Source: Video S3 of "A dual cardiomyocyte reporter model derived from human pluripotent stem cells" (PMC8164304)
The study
The authors engineer human H9 pluripotent stem cells with mCherry driven by the alpha myosin heavy chain (aMHC) promoter, intended to mark atrial cardiomyocytes, and add ASAP2f, a green fluorescent membrane voltage indicator delivered by lentivirus. Cells are differentiated into cardiomyocytes with the GiWi protocol.

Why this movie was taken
It is part of the basic characterisation of the dual reporter cells, live on day 29 of differentiation; no drug treatment is mentioned. The caption lists brightfield, ASAP2f (voltage) and mCherry (aMHC promoter activity) and is shared by Videos S3 to S5. The first and last frames show one greyscale panel that looks like transmitted light (brightfield or phase); the channel is not labelled, and whether others appear in between is unsure. There are 105 frames; no clock, frame interval or scale bar is given.

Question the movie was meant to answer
What do the cells do during the recording, do position, shape or brightness change, and if so where and with what timing?

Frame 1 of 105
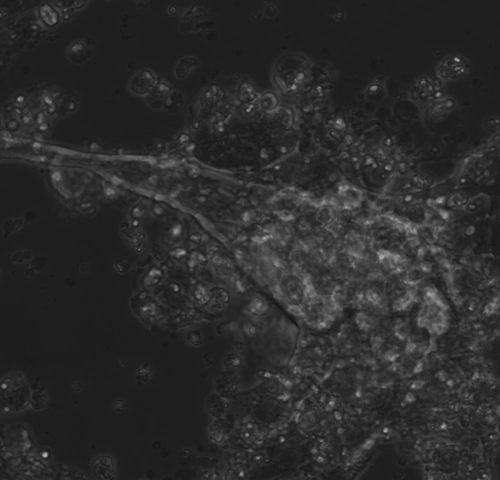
By day 29, these H9-derived cultures should contain cardiomyocytes that fire spontaneously, and here they have gathered into a thick, multilayered mass of tightly packed cells. Taut, smooth-edged strands run out of the mass and merge into a cable that leaves the field, while rounded cells and granular clumps, probably dying or loosely attached, surround it. The straight, sharply bent edges suggest that the tissue is under tension between anchor points, as happens when cardiomyocytes and accompanying stromal cells pull a monolayer into ridges.

In cardiomyocytes generally, an action potential opens L-type calcium channels, calcium entry triggers further release from the sarcoplasmic reticulum, and myosin shortens the sarcomeres; gap junctions spread the excitation so that neighbours contract together. The reporter line is built to read this chain at two points, with ASAP2f dimming as the membrane depolarises and mCherry reporting aMHC promoter activity. This frame appears to be transmitted light, so it shows structure and can reveal contraction, but neither voltage nor atrial identity.

A single frame cannot say whether the tissue is resting or mid-beat. If it beats, the mass should shorten and recoil repeatedly, tugging the strands, while debris not attached to it stays put or is only passively jostled.

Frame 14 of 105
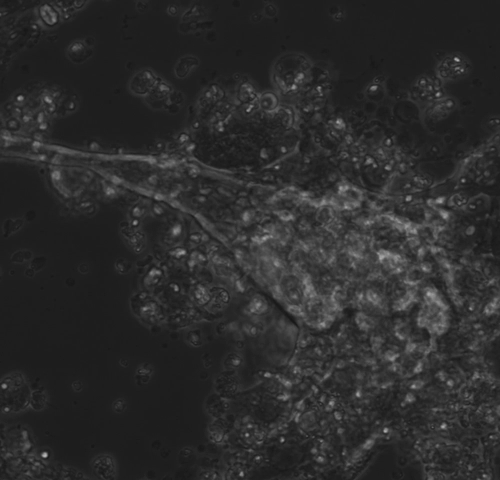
The tissue is mechanically quiet over this stretch. The mass and the wedge between the strands keep their outline and spacing. Only the cable and the clump attached to it settle sideways, by about a pixel within the first half-dozen frames, with no pull toward the mass. That small settling probably comes from tissue beyond the field to which the cable is tied, since the wedge does not shorten with it. The cells here are therefore probably in the relaxed phase between beats, when calcium has been pumped back into the sarcoplasmic reticulum and few cross-bridges are cycling. A preparation that does not beat would look the same, and without a frame interval this pause cannot be compared with a normal beating period.

The strands keep their shape throughout, so the tension they carry looks steady rather than beat-driven. It probably comes from the matrix and the resting pull of non-muscle cells. This stillness says nothing direct about membrane voltage, since the image still appears to be transmitted light, but it gives a baseline for judging any later contraction.

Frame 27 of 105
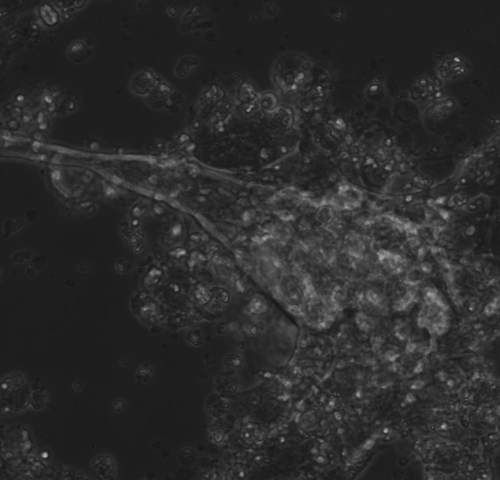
The tissue stays mechanically quiet through this stretch as well: cells inside the thick mass keep their spacing, and the sharp corner where the lower strand ends against the mass does not move. A contraction strong enough to shorten the mass should pull on that corner and bend or shift the strand, so the sampled moments show no such beat.

The quiet period now covers about a quarter of the recording. If the frames were taken quickly, it could still fit inside one diastolic interval, since spontaneous beating in stem-cell-derived cardiomyocytes is often slow and irregular. If they were taken slowly, this region is more likely not beating, or beating too weakly to move tissue held by its anchors. Electrical activity without visible shortening also remains possible, because this apparently transmitted-light view does not report ASAP2f.

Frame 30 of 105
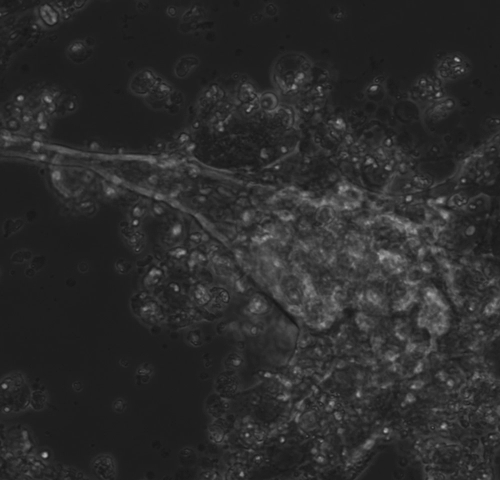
The tissue remains mechanically at rest. Across these consecutive frames the loosely attached rounded cells beside the lower strand keep their positions relative to it, and the strand and the mass keep their shape, so no shortening or recoil is visible. Because no recorded frame is skipped here, a twitch could be missed only if it fell entirely between two exposures or was too small to see, which makes the unsampled-twitch explanation less likely for this short stretch, though not for the longer ones before it.

The cells could still be between spontaneous beats, or this region may not beat visibly at all; these few frames cannot separate the two. The membrane voltage also remains unknown.

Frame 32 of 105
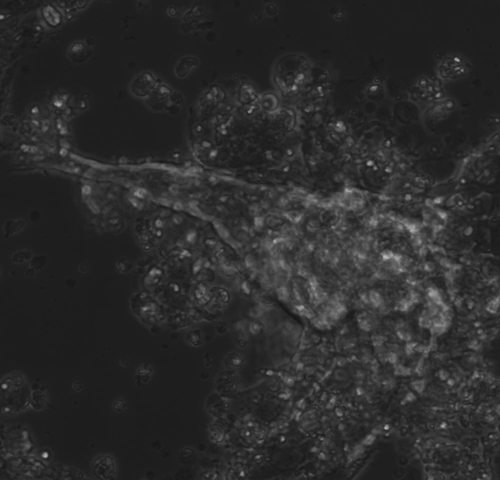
The tissue contracts: the first clear mechanical event after the long quiet stretch, so the earlier possibility that this region does not beat is now much weaker. Cable cells are drawn toward the mass in two similar steps and have not recoiled by frame 32. Their displacement falls sharply along the strands, with only a small shift at the lower corner, so the wedge of tissue between cable and mass is shortening. Detached cells nearby stay put, ruling out stage drift.

The strands bow and kink, as if they are folding passively while neighbouring cells shorten; a strand simply pulled by the mass should stay taut. Cardiomyocytes in the wedge and mass are probably generating the force, through calcium-triggered cross-bridge cycling. Tissue at the cable's far side is carried inward too, so that end is not rigidly anchored.

One contraction shows neither rhythm nor its electrical trigger; recoil and recurrence would support spontaneous beating.

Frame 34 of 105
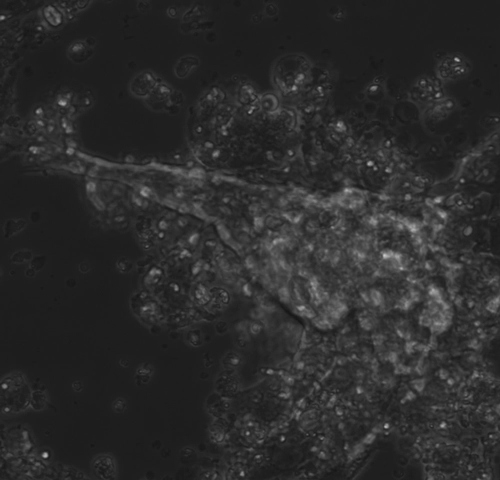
The tissue reaches the peak of its contraction, the inner wedge first and the cable last. Cells in the outer wedge and cable move clearly toward the mass from frame 32 to 33. By frame 34 the outer wedge has almost stopped and the lower strand's bend has stopped, while the cable's far end is still being carried inward a little. Total shift remains largest in the cable, about 8% of the field's width, and only about a tenth of that at the lower corner; detached cells nearby hardly move, so this is active pull along the wedge and not drift.

Cells hanging below the lower strand also rise slightly toward the upper strand in the last step, so the wedge narrows a little as well as shortening. That probably reflects cardiomyocytes pulling in several directions, or slack strands folding.

The slowing is probably where cross-bridge force comes to balance the resistance of stretched matrix and neighbouring tissue, perhaps as cytosolic calcium begins to fall; neither is measured here. The later arrest of the cable could come from its compliance or from later shortening there. The tissue has not clearly recoiled, so relaxation and rhythm remain untested.

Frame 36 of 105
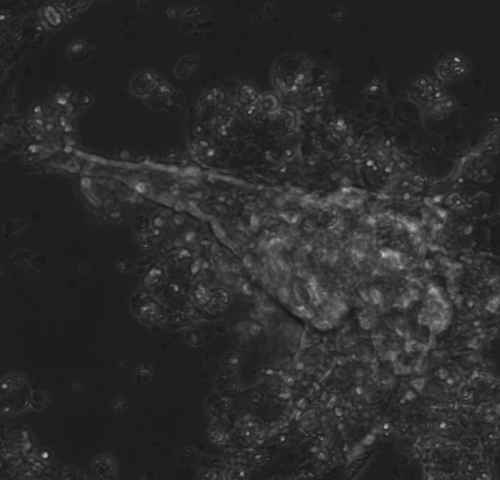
The tissue has begun to relax, so the wedge's contraction peaked at about frames 33 to 34. Cells in the outer wedge move back outward, away from the mass, in a small step and then a larger one. The lower strand's bend moves out almost as far as they do, although it had shortened only half as far. Re-lengthening therefore starts mainly inside the bend, next to the mass, rather than retracing the shortening in reverse. The cable's far end holds its inward position to frame 35 and only starts to slide back by 36; the lower corner barely moves and most detached cells hold still.

Meanwhile cells in the mass's centre and on its side away from the cable drift toward the upper strand, by a few percent of the cable's travel. They may be shortening later, or shifting passively as the wedge lets go.

This reversal with almost no plateau favours a brief twitch over sustained contracture or slow stromal pulling. Cardiomyocytes are probably returning calcium to the sarcoplasmic reticulum through SERCA and exporting some by sodium-calcium exchange, so cross-bridges detach and stretched matrix, neighbouring tissue and the compressed wedge drive the elastic return.

The lower strand still has its kink, so relaxation is incomplete. One shortening and recoil fits a heartbeat-like twitch, but rhythm needs a second.

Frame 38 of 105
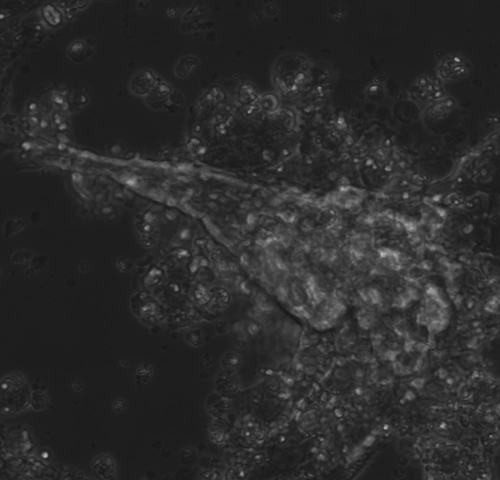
The tissue is still relaxing, and the larger second step by frame 38 shows no slowing yet. Cells in the outer wedge slide farther out along the cable, and the lower strand's kink travels about three-quarters as far with them, while the lower corner moves only slightly and most nearby detached cells hold still. Most of the re-lengthening still lies between the kink and the mass's inner edge, so the most active cardiomyocytes are probably there. In the second step the outer wedge speeds up but the kink does not, so the stretch between them now begins to lengthen too.

Cells at the cable's far end move outward less than those in the outer wedge, so the stretch between them shortens as the wedge lengthens. This fits tissue in series that the contraction stretched and that now recoils as cross-bridges detach. Cells touching the upper strand follow it while most of their clump stays put, so they are attached to it.

The kink persists, so full rest length has not been restored.

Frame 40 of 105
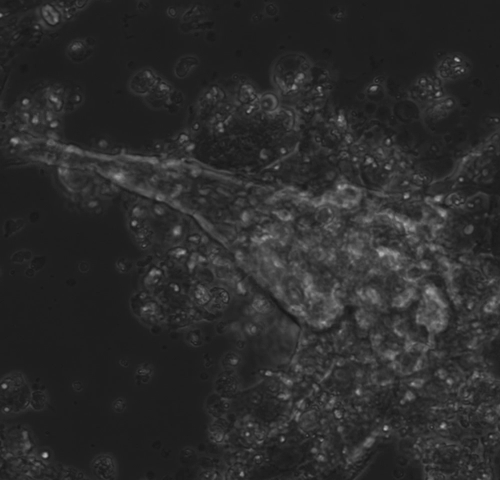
The outer wedge keeps relaxing at a steady pace, with two equal steps, and has still to reach its rest length. Cells at the cable's far end now slide outward as far as those in the outer wedge. The segment between them has therefore stopped shortening and travels as a unit, which suggests it has given back most of its stretch and that tissue beyond the field is pulling the cable out as cross-bridge force falls.

The lower strand's bend moves only about half as far as the outer wedge and is already back near its rest position by frame 40. Re-lengthening has thus passed from the inner region to the stretch between bend and cable, which fits a folded strand being pulled straight again. The lower corner shifts little. Some clump cells nearest the lower strand follow it outward while deeper ones do not move, so those cells are attached to it and the clump deforms passively.

Cells in the mass's centre and on its side away from the cable are now at their farthest from rest, displaced toward the upper strand by about a tenth of the cable's peak travel. The mass is therefore not in phase with the wedge, either because some of its cardiomyocytes shorten later or because the releasing wedge lets it shift. No second contraction has appeared, so rhythm remains untested.

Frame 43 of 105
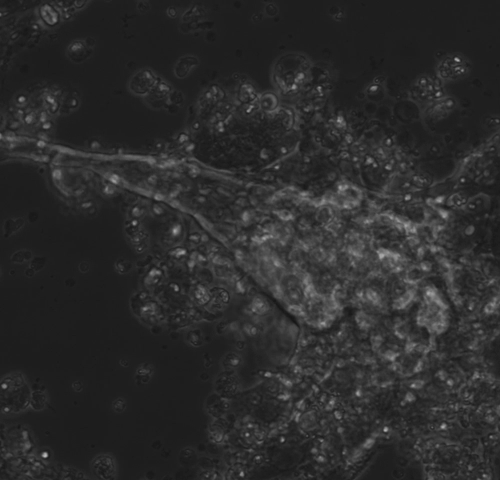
The tissue is finishing most of its relaxation, the inner wedge first and the cable last. Outer-wedge cells slide out clearly to frame 41, then almost stop by frames 42 to 43, so little contractile force probably remains there and the stretched matrix is near balance. Farther in, cells at the lower strand's bend swing slightly past their rest position at frame 41 and then ease back, a small overshoot of about a tenth of the outer wedge's travel at most. This fits elastic recoil being pulled out by a cable still under tension, then settling. The strand keeps a slight bend, and cells in the mass's centre slide back toward their rest position.

The cable's far end is still creeping outward at frame 43, in shrinking steps, and has travelled much farther than the outer wedge, so the segment between them is now lengthening. This makes the earlier picture of that segment as purely passive series tissue less secure. It may contain cardiomyocytes that shortened and relaxed later than the wedge, as delayed excitation would produce, or tissue beyond the field may be pulling it, elastically or by contracting. Motion alone cannot separate these. Nearby detached cells hardly move, and no second contraction is clear yet.

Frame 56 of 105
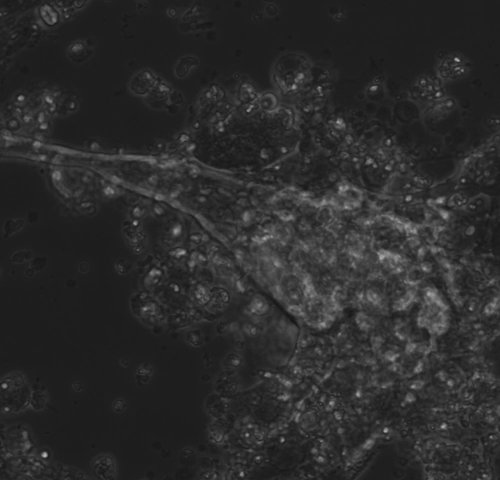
The tissue finishes relaxing and returns to a quiet, diastole-like state. The outer wedge hardly shifts, and the slight bend in the lower strand remains, so that bend is more likely part of its relaxed shape than leftover contraction. One cell on the strand loses its bright edge without moving sideways, which may mean the wedge is still settling slightly in depth.

The cable's far end creeps a little farther outward, mostly by about frame 49, and then nearly stops. Cells of the attached clump above it follow. There is no inward rebound, which weakens the idea that a twitch beyond the field was pulling the cable. Late relaxation or slow viscoelastic recoil of matrix and stromal cells fits better.

A twitch as long as the first, about a dozen frames, should have been caught at this sampling, so probably none occurred. If beating is regular, the long quiet start implies a cycle of at least about 30 frames. Rhythm remains unproven.

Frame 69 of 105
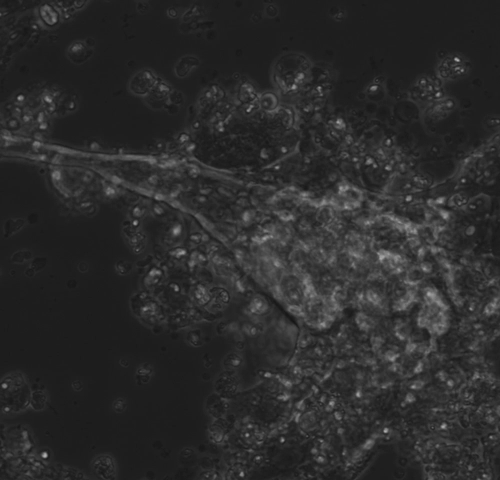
The tissue stays in mechanical rest through this whole interval. Cells inside the mass, the wedge and the cable's far end hold their positions, so the slow outward creep after the twitch has finished and the matrix and attached cells have probably settled into force balance. The gentle bend in the lower strand also persists, which supports reading it as part of the relaxed shape.

About 38 frames have now passed since the contraction began near frame 31. A second twitch of similar length and size should have been caught, so if beating is regular, the cycle is longer than that, beyond the earlier minimum of about 30 frames. In stem-cell-derived cardiomyocytes generally, pacemaker currents and sodium-calcium exchange slowly depolarise the membrane between beats. That may be happening here or in pacing cells elsewhere, but voltage is not visible in this view, and a single irregular beat remains possible.

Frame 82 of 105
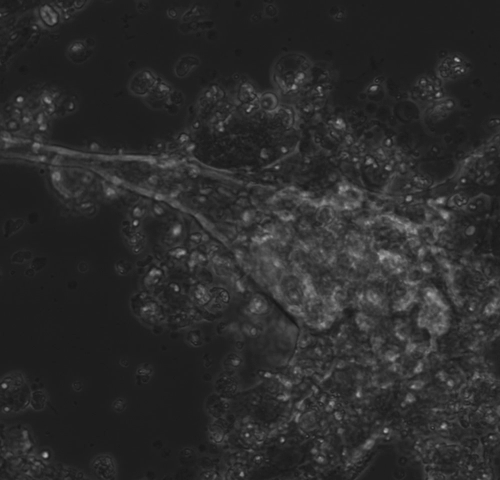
The wedge and the mass remain in mechanical rest, but the cable does not stay perfectly still. From about frame 79 the cable's far end and the clump attached to it drift sideways, across the cable's length, by under 2 pixels, about a twentieth of their travel in the earlier twitch. The outer wedge follows by about half as much, and the bend, mass and detached cells do not move with them. There is no pull toward the mass, so this is unlikely to be a beat of the cardiomyocytes that drove the twitch. Tissue beyond the field to which the cable is tied has probably shifted it, whether by its own weak contraction or by slow stromal pulling. Active force in the mass is probably low and steady.

About 51 frames have now passed since the contraction began near frame 31, and a twitch of similar size and duration would have shown here. If the beating is regular, its period exceeds that span, so the relaxed phase is several times longer than the visible twitch. Slow pacemaking, intermittent conduction into this region or a single irregular beat could each explain the pause. Weak or electrical-only activity also remains possible, because this view shows no voltage signal.

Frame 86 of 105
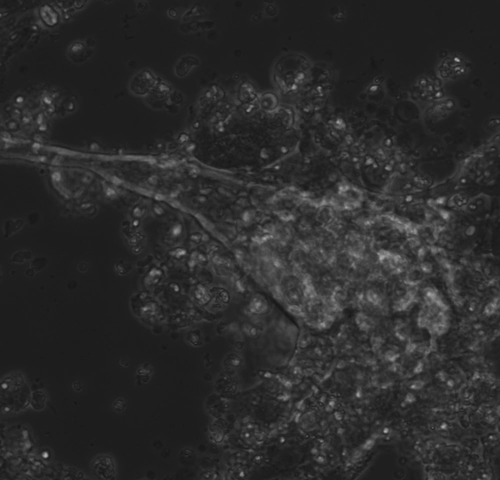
The tissue is still mechanically at rest. The cable's small sideways drift comes to an end by about frame 84, leaving it slightly displaced, and cells along the strands and in the outer wedge otherwise keep their positions through these five consecutive frames, with no inward step like those that opened the first contraction. Because no recorded frame is skipped here, even the start of a similar twitch should have shown. Active cross-bridge force in the cardiomyocytes is therefore probably still low, with passive tension holding the strands in their relaxed shape.

About 55 frames have now passed since the contraction began near frame 31, so any regular cycle must be longer than that. Pacemaker cells here or elsewhere could be slowly depolarising toward threshold without moving the tissue, but this view does not report membrane voltage. The stillness thus extends the pause without telling slow regular beating from blocked conduction or an isolated beat.

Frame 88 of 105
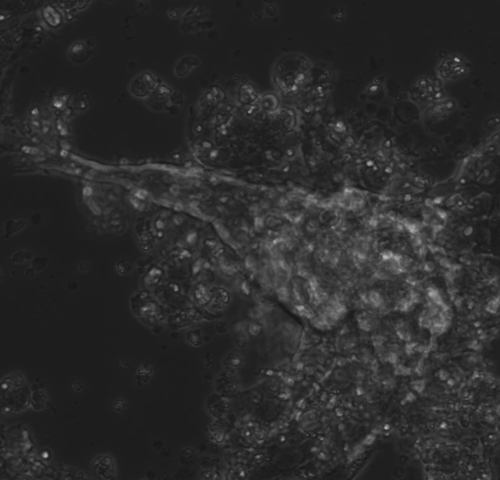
The tissue contracts again, so the first twitch was not an isolated beat. Shortening starts between frames 86 and 87 and continues to frame 88 in a slightly smaller step, with no recoil yet. The first contraction began near frame 31, so the two onsets are about 56 frames apart. The quiet opening fits that cycle, but one interval cannot prove a regular rhythm.

The pattern resembles the first beat: outer-wedge cells move strongly toward the mass, cells farther in along the lower strand move less, the corner barely shifts and detached cells hold still. The same cardiomyocytes in the inner wedge and mass have probably been re-excited and again released calcium to drive cross-bridge cycling. The cable's far end moves nearly as far as the outer wedge, so that segment is mostly towed inward, dragging its attached clump along. Both strands buckle, consistent with neighbouring cells folding them. Whether a local pacemaker or conducted excitation triggered this remains unseen.

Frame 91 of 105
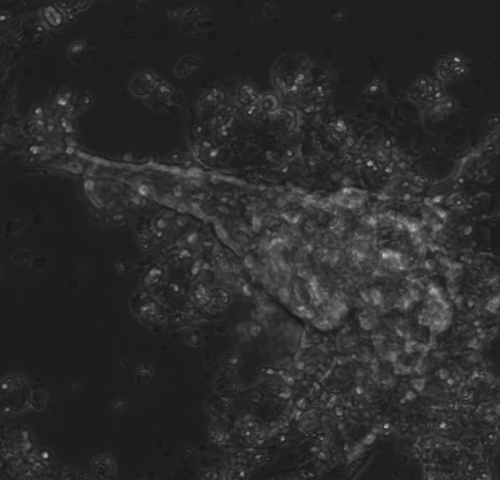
The second contraction peaks at about frames 89 to 90, and the outer wedge begins to relax. Cells along the lower strand take one more clear inward step to frame 89, almost stop by 90, then slide back outward by 91, while detached cells hold still. The peak comes about 56 frames after the first beat's, matching the spacing between onsets and so strengthening the case for slow repeated beating, though two beats cannot establish regularity.

The cable's far end keeps moving inward to frame 90 and has barely turned back by 91. Its lag echoes its late recoil in the first beat and could reflect delayed excitation or viscoelastic coupling. Cells on the lower strand also rise toward the upper strand, narrowing the wedge.

The upper strand straightens although its ends remain closer together than at frame 88. Purely passive folding therefore explains it less well: the strand probably takes up its slack elastically or contains cells that contract, unless some folding is hidden in depth.

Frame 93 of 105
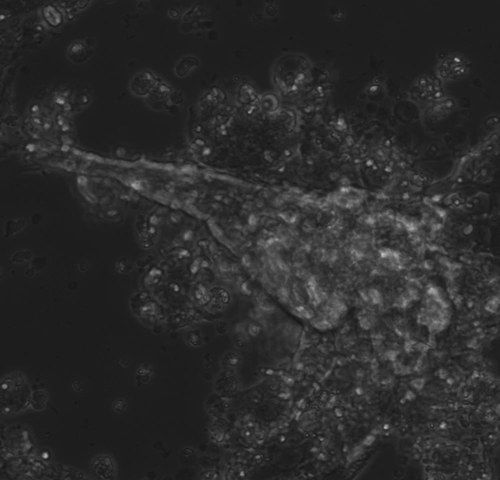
The tissue relaxes in earnest, and the recoil speeds up. Cells in the outer wedge slide farther out along the lower strand, with the step to frame 93 larger than the one to 92, while the lower corner and most detached cells hardly move. This gradual start followed by a faster return matches the first beat, about 56 frames earlier, so the same cardiomyocytes are probably clearing calcium and releasing cross-bridges on a similar schedule.

The strand's bend moves out almost as far as the outer wedge in both steps. Re-lengthening therefore begins mainly between the bend and the mass, as it did in the first beat, which places the first fall in force in that inner region. Cells in the mass's centre drift toward the upper strand at the same time, again out of phase with the wedge.

The cable's far end has now clearly reversed but travels only a little over half as far as the outer wedge, so the segment between them shortens. That repeats the first beat and fits stretched tissue giving back its stretch, although later relaxation of cardiomyocytes there remains possible. Clump cells touching the upper strand ride outward with it, while most of their clump stays put.

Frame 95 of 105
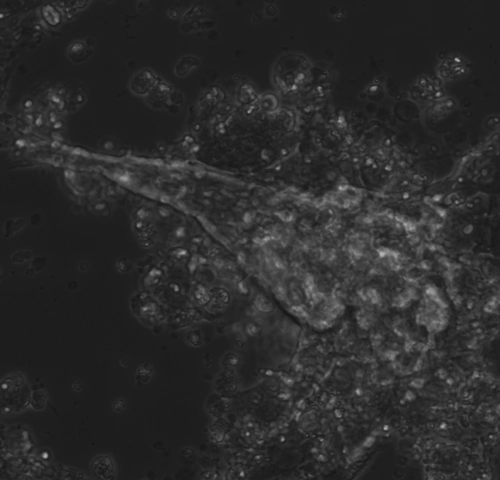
The tissue keeps relaxing at a growing pace, with no sign yet of settling. Outer-wedge cells slide outward farther in the step to frame 95 than in the one before, while the lower corner shifts only slightly and most detached cells hardly move. Cross-bridge force is therefore probably still falling as calcium is cleared, leaving the stretched matrix to pull the tissue back.

The lower strand's bend keeps a nearly constant pace and so lags the outer wedge more and more, from about 70% of its movement to under 60%. Re-lengthening is therefore spreading outward, from the inner region next to the mass into the stretch between bend and cable, as it did in the first beat.

The cable's far end speeds up, from little over half the outer wedge's movement to most of it, so the segment between them is shortening more slowly. The first beat showed the same catch-up, which favours a property of the tissue, either viscoelastic coupling or later relaxation there. Cells touching either strand ride outward while deeper clump cells stay put, showing which ones are attached.

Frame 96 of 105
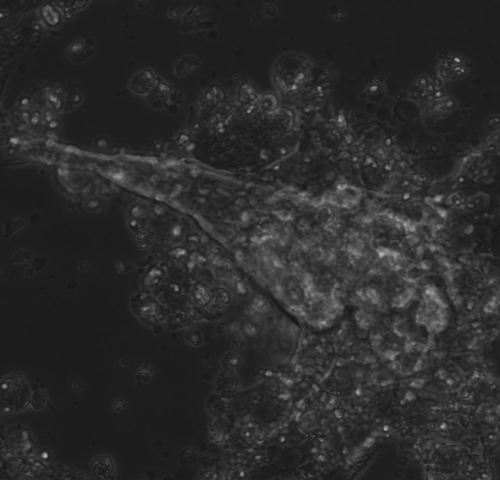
The tissue is still relaxing at a strong pace. The cable's far end has now caught up, sliding outward about as far as the outer wedge, so the segment between them has stopped shortening and travels as a unit. The first beat reached this stage at frame 40, again 56 frames earlier. The delay is therefore repeatable, as expected from a fixed mechanical coupling or excitation sequence, though motion cannot separate those.

Outward movement falls off inward along the lower strand: the bend moves a little under half as far as the outer wedge, and the corner only slightly. The bend has already reached its rest position, slightly past it, so the largest share of the remaining re-lengthening is between bend and cable. This fits force having fallen first in the inner wedge while tension from the cable draws the outer tissue out.

In the clumps beside the cable and lower strand, cells nearest the tissue move most, farther ones less and the deepest not at all. Cell adhesions are probably passing the movement on, shearing the clumps passively. Most detached cells hold still.

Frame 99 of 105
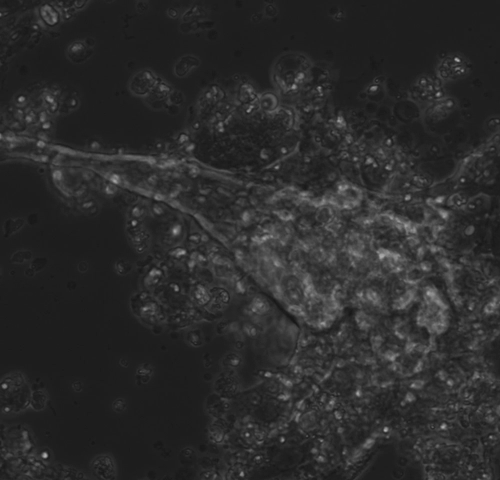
The outer wedge finishes most of its relaxation while the cable is still lengthening. Outer-wedge cells slide out clearly to frame 97, then almost stop by frames 98 and 99, and the lower corner and most detached cells hold still. Little cross-bridge force probably remains in the wedge, so the stretched matrix and cable tension are close to balance. Cells at the lower strand's bend again swing slightly past rest at frame 97 and ease back, as in the first beat, which fits elastic recoil under the cable's pull. The lower strand keeps its gentle bend, again as at rest.

The cable's far end keeps moving outward, with a smaller step to frame 99, and outruns the wedge. The segment between them therefore lengthens, and the nearest clump cells follow by smaller amounts. The first beat reached this stage at frames 41 to 43, again about 56 frames earlier. A late pull that recurs at the same phase is probably tied to the beat itself, either as slow viscoelastic recoil or as later relaxation of cardiomyocytes in or beyond the cable. An unrelated movement of the surrounding tissue is less likely. Without the voltage signal, delayed excitation cannot be tested.

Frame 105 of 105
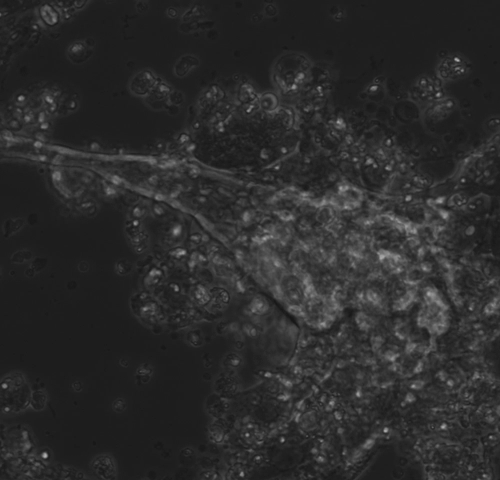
The tissue completes its second relaxation and returns to rest. The cable's far end creeps outward in shrinking steps, mostly by about frame 102, then almost stops, and nearby attached clump cells settle with it. The outer wedge and lower corner hardly shift, so active cross-bridge force is probably low there, while the cable eases toward balance with its matrix and neighbours. This slowing without inward rebound repeats the first beat and fits viscoelastic recoil or late local relaxation. The same cell on the lower strand again loses its bright edge without moving sideways, supporting a small settling in depth as part of each beat's end.

The recording thus shows two matching twitches about 56 frames apart, each brief beside the rest between them, with motion greatest in the outer wedge and cable. They fit slow, repeated cardiomyocyte beating, but a third would fall beyond the recording, so regularity is unproven. The visible transmitted-light view leaves voltage, pacemaker site and atrial identity untested.

